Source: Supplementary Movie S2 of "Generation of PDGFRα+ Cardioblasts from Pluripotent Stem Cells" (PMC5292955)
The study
The authors derive Flk1+ mesodermal precursor cells (MPCs) from pluripotent stem cells, mainly mouse, sort them at day 4.5, and test how small molecules affect their fate. CsAYTE combines cyclosporin A, Y27632 (ROCK inhibitor), Trolox (antioxidant) and EW7197 (ALK5 inhibitor).

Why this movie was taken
It follows Flk1+ MPCs over time in medium with CsAYTE. It is a single greyscale transmitted-light view that looks like phase contrast, with no fluorescent marker visible. The cells are probably from mouse embryonic stem cells on mitomycin-treated OP9 stromal feeder cells, the paper's standard culture, but the legend does not state the line or the feeder. The printed clock runs from 00:00 to 50:50, most likely hours:minutes; whether zero is the moment CsAYTE was added is not stated. A scale bar is shown without a stated length. There is no untreated control panel.

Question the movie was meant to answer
What happens over time to the shape, number and arrangement of Flk1+ MPCs kept in CsAYTE?

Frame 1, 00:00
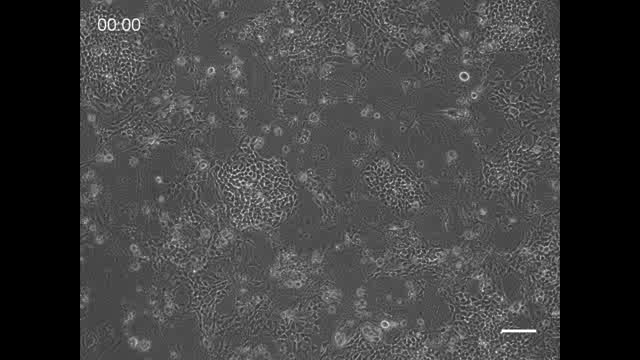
Flk1+ mesodermal precursors are uncommitted cells that can become cardiomyocytes, endothelium, smooth muscle or blood, and their choice depends on signals from the medium and probably from OP9 stromal feeders beneath them. CsAYTE acts on several of these inputs at once. Cyclosporin A strongly favours cardiac fate in these precursors on OP9, but apparently not through calcineurin–NFAT, because FK506 and an NFAT inhibitor did not reproduce the effect (PMC3043062). Y27632 lowers ROCK-driven actomyosin tension and often helps dissociated cells survive, Trolox limits oxidative damage, and EW7197 blocks the TGF-β signalling that can push cells toward mesenchymal or smooth muscle-like states. The movie asks how cells under this mix grow, change shape and organise, though without a control no change can be pinned on one compound.

At clock zero the precursors have apparently already settled and formed groups, since sorted single cells would start out scattered. Small polygonal cells pack edge to edge in discrete islands, an epithelial-like arrangement that suggests close adhesion and probably local proliferation, although aggregation could also build it. Between islands, elongated cells form looser strands; these may be precursors, their derivatives or feeders. Scattered rounded, refractile cells could be dividing, loosely attached or dying. Nothing here yet identifies cardiomyocytes.

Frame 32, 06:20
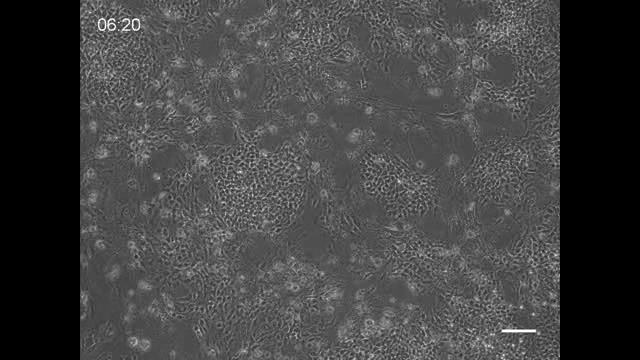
The precursor islands grow outward as coherent sheets, most likely because their cells are dividing. Both central islands widen gradually over six hours, covering by eye roughly two-fifths more area or somewhat above that, while their cells stay tightly packed and do not obviously enlarge. Spreading alone should have produced larger, flatter cells, so cell number has probably risen. Such growth would fit a cycle of about half a day, plausible for mouse progenitors, although some cells may also join from neighbouring strands, and individual divisions cannot be resolved. The cells between the islands also become denser and begin to link patches.

In the open ground, by contrast, larger, flatter cells are being lost. Several pull in their edges within about half an hour, round up into bright refractile rings, then abruptly turn into dull lumps that stay where they formed: near the lower edge at 01:20–01:50, between the islands at 02:50–04:10 and above the small island at 05:20–06:10. Contraction, loss of refractility and a lasting remnant fit death in place better than mitosis or drifting debris. At least one other rounded cell leaves no lump, so it may have divided, detached or respread. The dying cells could be feeders, but nothing labels them. Nothing yet marks a cardiac fate.

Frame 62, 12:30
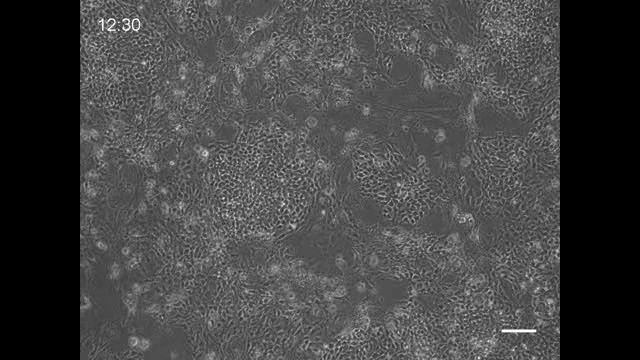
The precursors keep expanding as cohesive sheets, and division probably remains the main driver. The large island advances mainly into the space above it, gaining by eye about a third in area over six hours while its cells stay small and polygonal, so its growth has not obviously stalled. The smaller island also widens, but its margins become more irregular and its cells less tightly packed, so spreading or migration probably contributes more there. Around the large island, elongated cells line up along the border, most clearly at its lower right, perhaps guided or compressed by the growing sheet.

Elsewhere, cells fill much of the space between patches, and a gap near the upper right closes late. Other gaps persist with rounded outlines, so cells are not entering all open areas equally. These gaps are not simply empty: in the open ground above and beyond the small island, a flat, angular cell draws itself in from about 07:40, becomes a bright figure-of-eight by 08:10, and collapses by about 09:20 into a dull lump that remains in place. This again looks like a flat cell dying where it stood, possibly a feeder. No cardiac phenotype is evident.

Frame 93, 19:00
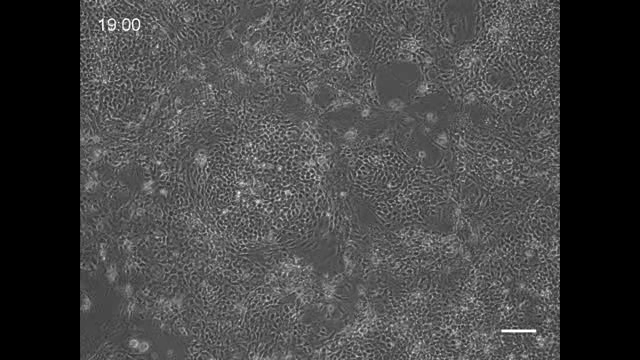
The precursor islands are merging with the surrounding population, most likely because cells keep dividing on both sides of each border. Nearly smooth, open ground falls by roughly half over this interval: the clear strip above the large island is largely filled by about 17:00, the gaps beyond the small island shrink, and the space below the large island narrows. The lower left corner stays the largest open area. The large island still has a core of small polygonal cells, now bordered on its left by dense rows of elongated cells. Crowding and guidance by neighbours could both produce that alignment. The small island's outline blurs into adjoining tissue, and its cells begin to curve around a common centre.

The flat and spindle-shaped cells of the remaining open strip are still being lost. One near the gap above the small island contracts at 16:20–17:00 into a dull round body, and a long spindle beside it shortens from 17:00 to a bright ring at 18:10, then turns dull. That gap meanwhile becomes rounder and wider, and a faint curved cell outline lies inside it, so at least part is covered by a flat cell. Bright points also begin to accumulate over the large island from about 15:00; they could be mitotic or dying cells. No cardiac structure is evident, and frames about 12 minutes apart could not show beating.

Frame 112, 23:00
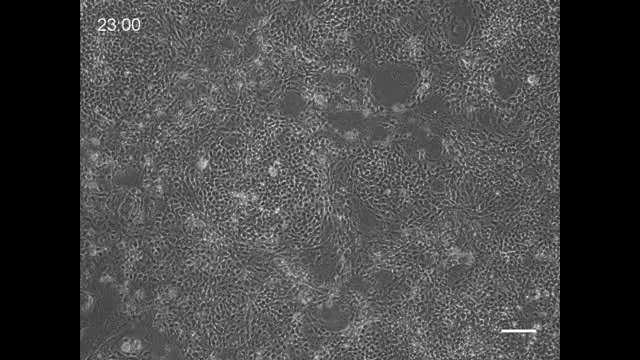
The precursor population is both packing into a denser layer and still taking the last open ground. Nearly smooth area falls by over a third in these four hours, mainly as cells enter the lower left corner and the space below the large island. The large island's core cells stay small and polygonal, while its upper and left borders grade into neighbouring tissue and the rows of elongated cells on its left become less distinct. In the small island, cells form a clear whorl, as confined cells often do when they align with their neighbours.

Openings behave differently from one another. The gap above the small island keeps about the same size, with the outline of a flat cell visible inside it. A smaller clearing to its left closes when its occupant contracts at about 20:00–20:20 into a ring, then a compact bright body that remains for hours. At the upper right, in contrast, a clearing reopens from about 21:00 close to where a gap had closed near 12:30, so the layer can pull apart again after filling. Tension in the aligned cells or fluid beneath them could do this. Bright material lingers over the large island for hours, fitting loose or dying cells better than brief mitoses. No cardiac phenotype is evident.

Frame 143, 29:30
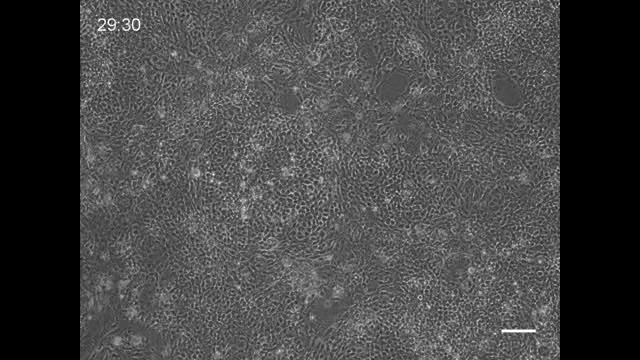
The precursor layer is closing most of its remaining openings, probably because division keeps adding cells that crowd into them. Open ground falls by well over half, with the lower left corner filling steadily and the slit-like clearings below the small gap and at the far left disappearing.

The gap above the small island shows what had been occupying it. From about 24:30 the flat cell outlined inside it draws in its edges, and by about 25:20 it is a thick bright ring against the upper right rim. By 25:50–26:10 the ring is gone without leaving a dull lump, and its place is smooth again. The gap, briefly about half its former size, partly recovers, then shrinks gradually to roughly a third by 29:30. The cell may have respread, perhaps after dividing, or detached; daughters were not resolved. Thus a flat cell, possibly a feeder, plausibly helped keep the precursors out. The reopened clearing at the upper right behaves differently, enlarging until about 27:00 into a smooth oval and then shrinking slightly, with no cell seen rounding up in it, so local tension or fluid may hold cells apart there.

The strip between the islands fills with packed cells, while the small island's whorl stays centred at the same place. Small refractile bodies remain clustered over the large island, most numerous around 25:00, fitting cells shed or dying under crowding, though some could be mitotic. No cardiac phenotype is evident.

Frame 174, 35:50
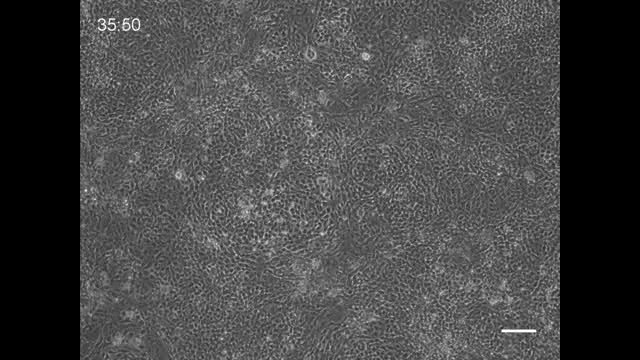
The precursor population is completing a nearly gap-free layer, and the last large openings close within about three hours. The gap above the small island, already small, disappears together with a cell inside it: from about 30:50 an edge there brightens, by 31:20 it has contracted into a refractile ring, and by 31:30 only dull material remains as neighbours close over most of the site. Death or detachment of a flat cell that had covered the spot is the simplest reading, although its identity is unmarked. The clearing above the large island fills by about 32:00. The smooth oval at the upper right shrinks slowly, then quickly from about 30:30, and is almost gone by 32:50, with no rounding cell seen, so crawling, rim contraction or fluid loss beneath the sheet could have closed it. The lower left corner also fills to a thinly textured margin.

A small clearing at the lower right, faint at 29:30, becomes sharper by about 33:00 and fades by 34:50, so the layer still yields locally. Core cells of the large island remain small and polygonal. The bright bodies over the island persist in about the same number, and some have gathered into a clump, which is too lasting for ordinary mitoses. The small island's whorl keeps its position. No cardiac phenotype is evident.

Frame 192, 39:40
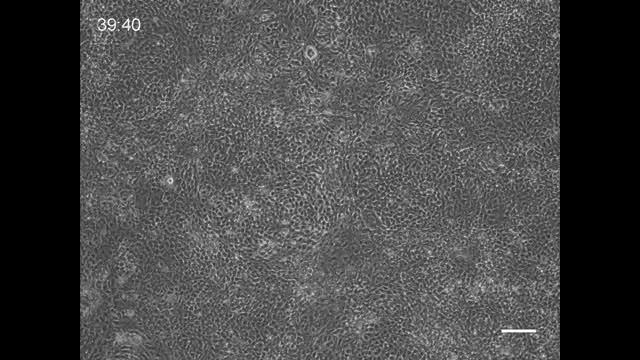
The precursors have reached near-confluence and now mostly rearrange in place. With little open ground left, the large island's border becomes harder to trace, and small polygonal cells run almost without interruption from its core across the former strip toward the small island. The arrangement there is durable: the small island's whorl is strikingly concentric at about 37:50 and stays centred on the same spot at 39:40, although fine cell patterns change within about half an hour. Aligned cells can therefore hold a collective pattern while shifting within it; focus changes may add to the apparent movement. Division probably continues, but cell number can no longer be judged from covered area.

The layer still yields at one place: the small lower right clearing returns at the site where it faded before 35:00, sharpens around 37:10, persists to about 39:00 and is fainter by 39:40. A repeat at one site points to a lasting local weakness, an underlying flat cell or a slight change of depth. Just beyond the large island's lower right edge, a low-contrast patch becomes more distinct; its cells may be flatter or lie at another depth, so it need not be a true gap.

The bright bodies over the island now become fewer, and one refractile body above is lost after about 38:30, while a ring-like one nearby persists, fitting loose cells or debris. No cardiac phenotype is evident.

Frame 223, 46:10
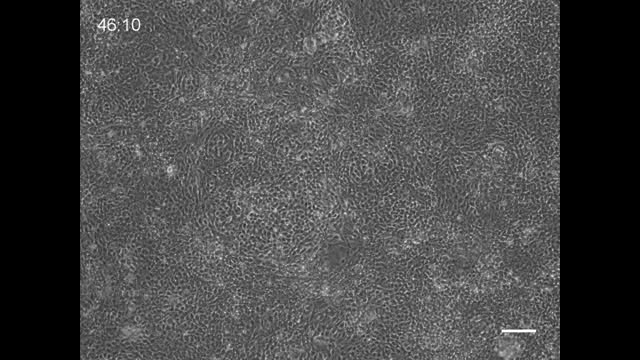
The precursors, now confluent, hold a swirled arrangement instead of spreading. The small island's old whorl, to the right of the large island's core, remains centred where it was, and a second swirl strengthens at the large island's upper left from about 42:00 and is clear by 46:10. Densely packed cells that align with their neighbours often form such patterns, so they need not signal a new fate. The spacing of cell outlines across the layer shows no clear change, so further crowding within the plane is not evident; continued division could be balanced by loss or by cells overlapping.

The low-contrast patch below the large island shrinks by roughly half as textured cells advance from its rim, so it behaves like a thin area being filled. The lower right clearing sharpens once more around 43:00 at its usual site and fades after about 44:00. Above the former small island, two or more elongated bodies abruptly become bright at about 40:40, in the seam where the last gap had been. They stay in place for about two hours, lose their refractility by 42:50 and leave a dull patch for a further hour or two. This resembles the earlier in-place cell deaths, now within a closed layer, although trapped debris is possible. Nothing shown establishes a cardiac phenotype.

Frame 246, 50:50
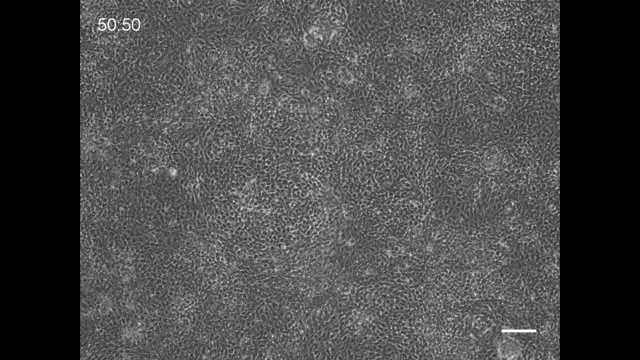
The precursor layer completes its closure, and its cells keep shifting within a collective pattern that largely holds. The thin patch at the large island's lower right shrinks quickly, is mostly filled by 47:50 and is hard to find at the end, presumably as neighbours crowd in. The swirl at the island's upper left loosens to the eye, but its cells still curve around nearly the same centre, and elongated cells still line the left border. The small island's whorl is recognisable at the same place until about 49:40, some thirty hours after it first became clear, and is weak in the last hour. Fine cell patterns change from half-hour to half-hour, so the swirls look like stable alignments through which cells move, not fleeting arrangements.

A refractile body appears above the large island at about 48:00, enlarges, then dims to a dull body; another cluster beside it shows at 50:00 and is gone by 50:50. Rounded bodies near the upper edge persist, possibly loose cells or small aggregates.

Overall, scattered islands became a dense, continuous layer, most likely through sustained division plus migration, while larger flat cells in the open ground rounded up and many were lost. Beating would not be expected yet: in similar cultures it starts three to four days after plating on OP9 (PMC3043062), and frames about 12 minutes apart could not show it. Cardiac fate, and CsAYTE's contribution, would need markers, faster imaging and an untreated control.

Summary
Flk1+ precursors are multipotent mesoderm cells whose growth, adhesion and fate depend on medium signals and probably on stromal feeders. CsAYTE inhibits ROCK and ALK5, limits oxidative damage, and includes cyclosporin A, whose cardiac effect seems not to run through calcineurin–NFAT (PMC3043062). At 00:00 the presumed precursors sit in tight islands of small polygonal cells, with elongated cells of uncertain identity between them. Through 12:30 the islands widen as cohesive sheets while their cells stay small, so division probably drives the growth, with some migration. In the open ground, larger flat or spindle-shaped cells contract, round up and often collapse into dull remnants, most clearly at 01:20–09:20 and 16:20–18:30. Islands and surrounding cells merge from about 17:00, and open ground, about a quarter of the field at first, falls to about 4% at 23:00 and almost nothing by 35:50. One opening at the upper right reopens from about 21:00 and closes by 32:50. A whorl at the small island stays in place from about 19:00 to 49:40, and a second swirl strengthens after 42:00. At 50:50 the cells form a dense, continuous layer with no visible sign of cardiac fate.

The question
The movie answers this partly. Arrangement is clearest: separate islands (00:00) widen (12:30), join into a layer with a few rounded gaps (29:30), and become nearly gap-free (39:40, 50:50), with lasting whorls. Number very probably rises, because covered area grows while island cells stay small, but divisions, deaths and arrivals were not counted, and area says little after confluence. Shape changes modestly: island cores stay polygonal, border cells elongate or align, and cell spacing shows no clear change late on. Cell identity is unmarked, feeders may contribute, and without an untreated control none of this can be attributed to CsAYTE. Cardiac differentiation is not shown, and frames about 12 minutes apart could not reveal beating.

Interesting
First, flat cells in the open ground round up, and many collapse in place as the precursors take over. The gap above the small island held such a cell: one rounded up at 24:30–25:50, and another contracted as the gap closed at 30:50–31:30. The sequence is clear; that these are dying feeders is a guess, and some may respread or divide. A feeder label with a live caspase reporter would test this.

Second, the small island's whorl keeps its centre for about thirty hours while fine cell patterns turn over. I am fairly confident of the persistence, less of the cell movement beneath it. Tracking sparsely labelled nuclei, with and without Y27632, would show whether cells flow through a fixed pattern.

Third, refractile bodies gather over the large island from about 15:00, are most numerous near 25:00, and thin out after about 37:00. Crowding might extrude or kill cells there, but mitosis or drifting debris could contribute, so my confidence is low. Live caspase and histone reporters, with density mapping, would show whether loss follows crowding.

